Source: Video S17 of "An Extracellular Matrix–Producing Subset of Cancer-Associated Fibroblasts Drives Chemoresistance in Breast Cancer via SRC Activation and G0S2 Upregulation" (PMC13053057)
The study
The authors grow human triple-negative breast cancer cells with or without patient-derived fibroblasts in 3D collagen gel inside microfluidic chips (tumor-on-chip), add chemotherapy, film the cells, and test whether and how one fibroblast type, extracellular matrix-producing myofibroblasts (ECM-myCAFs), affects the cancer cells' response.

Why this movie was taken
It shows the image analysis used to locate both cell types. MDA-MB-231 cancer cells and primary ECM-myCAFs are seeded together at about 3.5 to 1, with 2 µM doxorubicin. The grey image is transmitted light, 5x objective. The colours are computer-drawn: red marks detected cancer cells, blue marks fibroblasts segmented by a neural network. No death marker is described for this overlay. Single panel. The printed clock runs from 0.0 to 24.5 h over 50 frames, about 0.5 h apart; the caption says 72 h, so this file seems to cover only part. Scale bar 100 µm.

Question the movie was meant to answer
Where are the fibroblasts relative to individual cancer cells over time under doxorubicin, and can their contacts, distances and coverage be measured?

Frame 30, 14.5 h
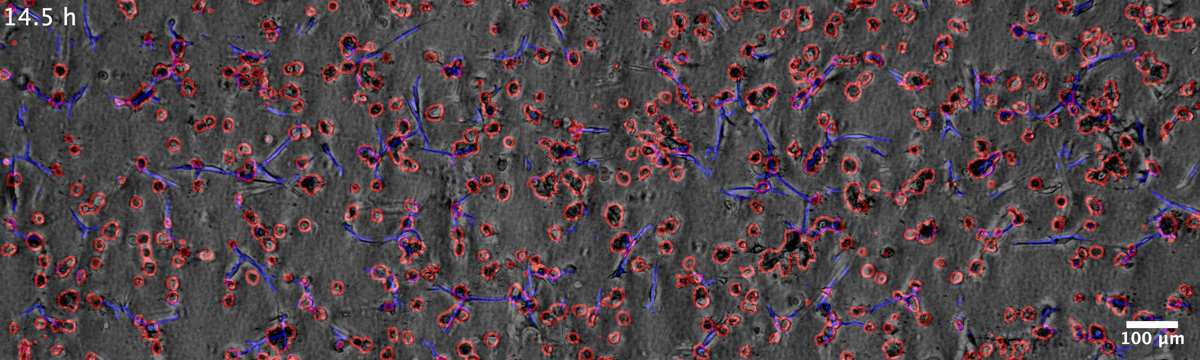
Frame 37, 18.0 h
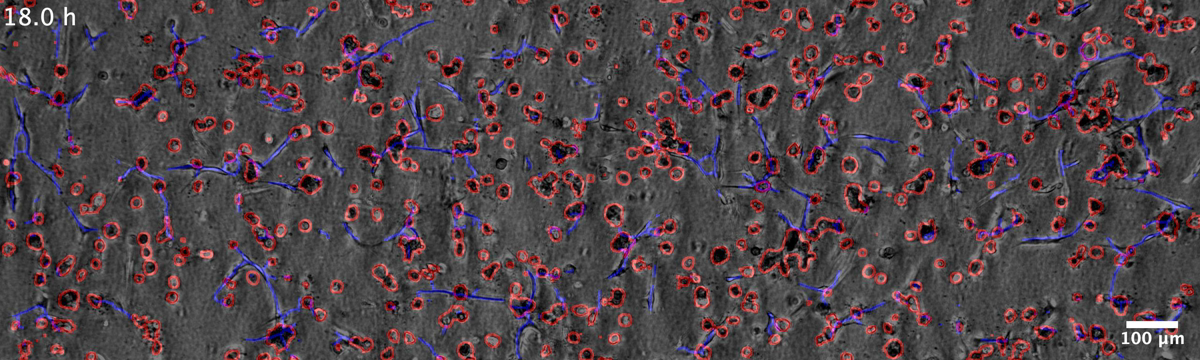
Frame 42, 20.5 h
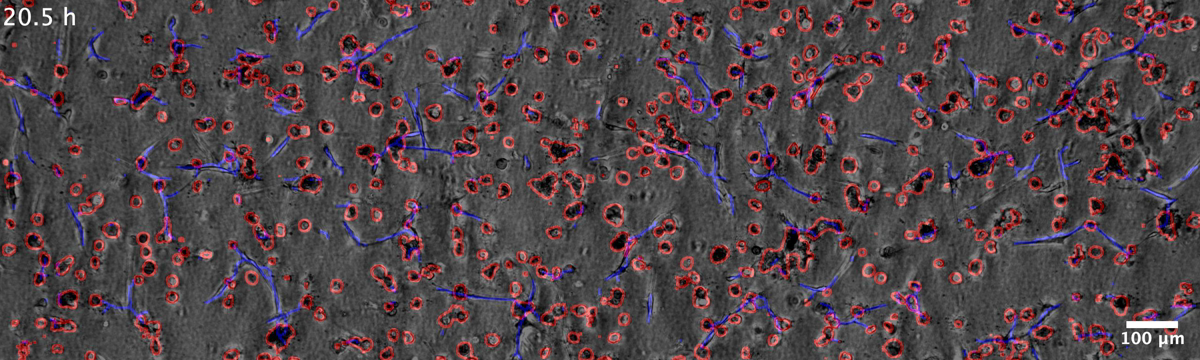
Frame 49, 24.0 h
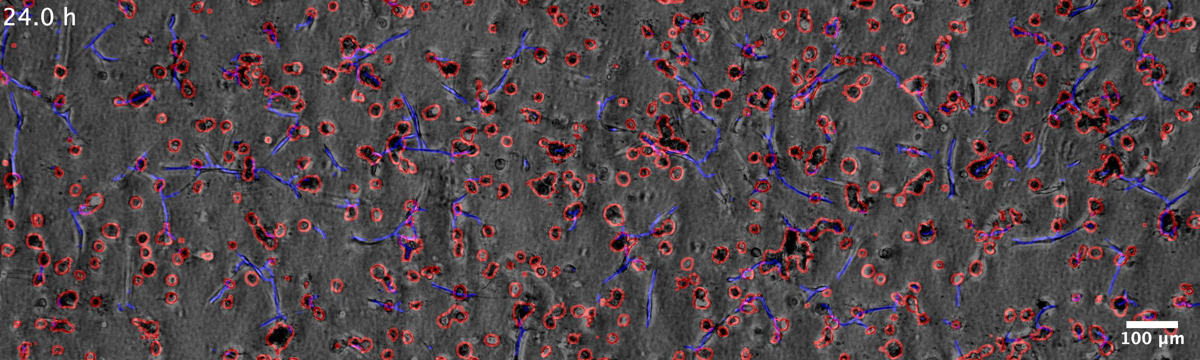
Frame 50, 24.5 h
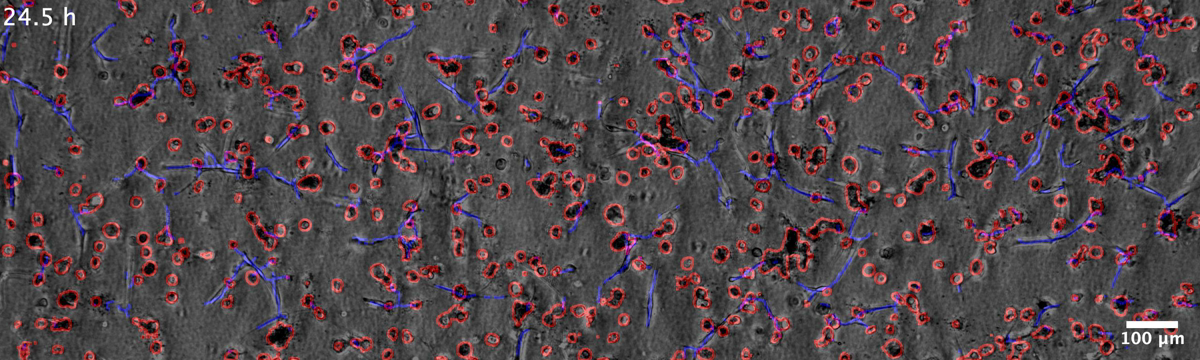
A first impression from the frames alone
A dark fibroblast-like body is replaced within about an hour by a granular patch and a leftover bead. Seen: a dense, dark wedge-shaped cell, intermittently traced as fibroblast, sits here from about 14 h and is still dark at 21.5-22.0 h. At 23.0 h the body is gone. A mottled oval patch of similar size lies beside its place and persists to 24.5 h, and a small dark bead stays where its lower end had been. This is unlike the tracing drop-outs elsewhere, where the dark body remained. Inference: the fibroblast may have lysed or collapsed under doxorubicin, it may have released suddenly and spread flat, leaving a tail fragment, or it may have left focus and exposed a granular cell beneath. The notes treat fibroblasts as unaffected by the drug, so a possible fibroblast death deserves checking.

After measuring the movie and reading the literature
A stretched fibroblast abruptly collapses into a patch
In one half-hour step a single stretched fibroblast in a drug-treated gel loses its dark body and a small granular patch appears beside it; whether it died or simply let go cannot be tested here, and similar collapses followed by a death signal occur in two cells of an untreated movie.

One fibroblast, stretched between several anchor points, loses its shape abruptly near the right side of the field. Whether it died cannot be tested here: the film has no death marker and ends four frames later.

What is seen is clear. From about 14 h the cell is a dark wedge whose lower end meets a small round bead and whose upper end lies by a straight strand running left. It is intact at 22.5 h and gone at 23.0 h; the grey level at its centre rises from 19 to 70 and stays at 84-90. A compact mottled oval appears in the same frame beside the upper end of the lost body, then pales and widens. Sharpness, neighbours, bead and strand do not change, so neither tracing nor refocus of the field explains it. One part of the first description is wrong: the bead is no leftover. It was there from the start, and the cell let go of it.

The other movies give a precedent but not a proof. In an untreated co-culture, a large Y-shaped fibroblast collapses between two hourly frames and turns visibly green only afterwards; a second untreated cell and one in the doxorubicin co-culture do the same with delays of 2-5 frames in all. That is 2 of 6 detected green onsets in the untreated film and 1 of 3 in the treated one; the other onsets did not follow such a collapse, and none was clear among those displayed from three fibroblast-only films. The published green is clipped, so the delay may be partly display.

Against death stand ordinary movements: 8 of 9 sudden changes displayed from the untreated film, and all 9 others displayed here, were cells moving. The patch also keeps changing, as a living, contracting cell would. Death with loss of anchorage is my leading reading at about 50%, living release follows at 40%. A role for doxorubicin is untested, and two of the three precedents had no drug.

The paper does not treat fibroblasts as unaffected. It shows that fibroblasts from some patients die under doxorubicin while others resist, and plots their apoptosis in this same co-culture. The film was used to measure distance and coverage in the first 8 h, so a loss at 23 h does not touch that analysis. The nearest record is therefore the source paper itself; only the look and timing of a single collapse are left as new. Retraction in collagen and sudden adhesion loss in dying cells are published.

The event is real, sudden and ordinary in kind. The raw 5-minute frames with an unclipped green channel would decide it.

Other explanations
(1) Living release: the lower end let go and the body contracted towards its other attachments, then flattened, about 40%. FOR: left strand stays, patch and curved edge keep changing, S3 fibroblast x141 y279 withdraws in frames 43-46 without green, and movement is the commonest cause of sudden change. AGAINST: the remnant is small, pale and mottled, unlike the 9 other displayed fibroblast changes in S17. (2) The cell left focus and uncovered something already there, about 8%. FOR: single plane. AGAINST: field sharpness, bead, strand and neighbour unchanged; patch template absent earlier. (3) Tracing or encoding artefact, about 2%: the grey image itself changes from 19 to 70. (4) Caused by doxorubicin: untested. 2 of the 3 matching cells are in untreated S3, and no rates were compared.

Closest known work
Nearest: PMC13053057 (source, opened): same co-culture and drug, fibroblast apoptosis and loss counted; what is left is only the look and timing of one cell's collapse. PMC8034728 (opened, passages): same group's chip and caspase reporter with MDA-MB-231, CAFs and doxorubicin; measures cancer cell death. PMC12384366 (opened, passages): in HeLa, doxorubicin apoptosis (contraction, blebbing) versus ethanol necrosis (abrupt loss of adhesion), label-free; other cell, flat culture. PMC2764386 (opened, passages): living fibroblasts in collagen extend and retract protrusions; supports living release. PMC7984637 (opened, passages): rear retraction in 3D matrix, A2780 cancer cells. PMC12697764 (search result only): secondary necrosis after caspase activation.

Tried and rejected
Matrix recoil by optical flow: ring speed at 46->47 was 0.32 px, no higher than the 0.29-0.47 px of other frames; no positive control was run, so it counts little. Counting similar events in S17: of 9 other fibroblast-like candidates displayed, none leaves an equally clear granular patch; no rate is claimed. The same step detector in S3 and S4: 9 displayed each, one collapse in S3 and none clear in S4; the S4 collapse was found only through its later green. Matching the S17 field to S4 to borrow its caspase channel: fields look different. Frame-to-frame correlation to test the clock: not decisive (0.954 S17, 0.890 S3, 0.932 S4).

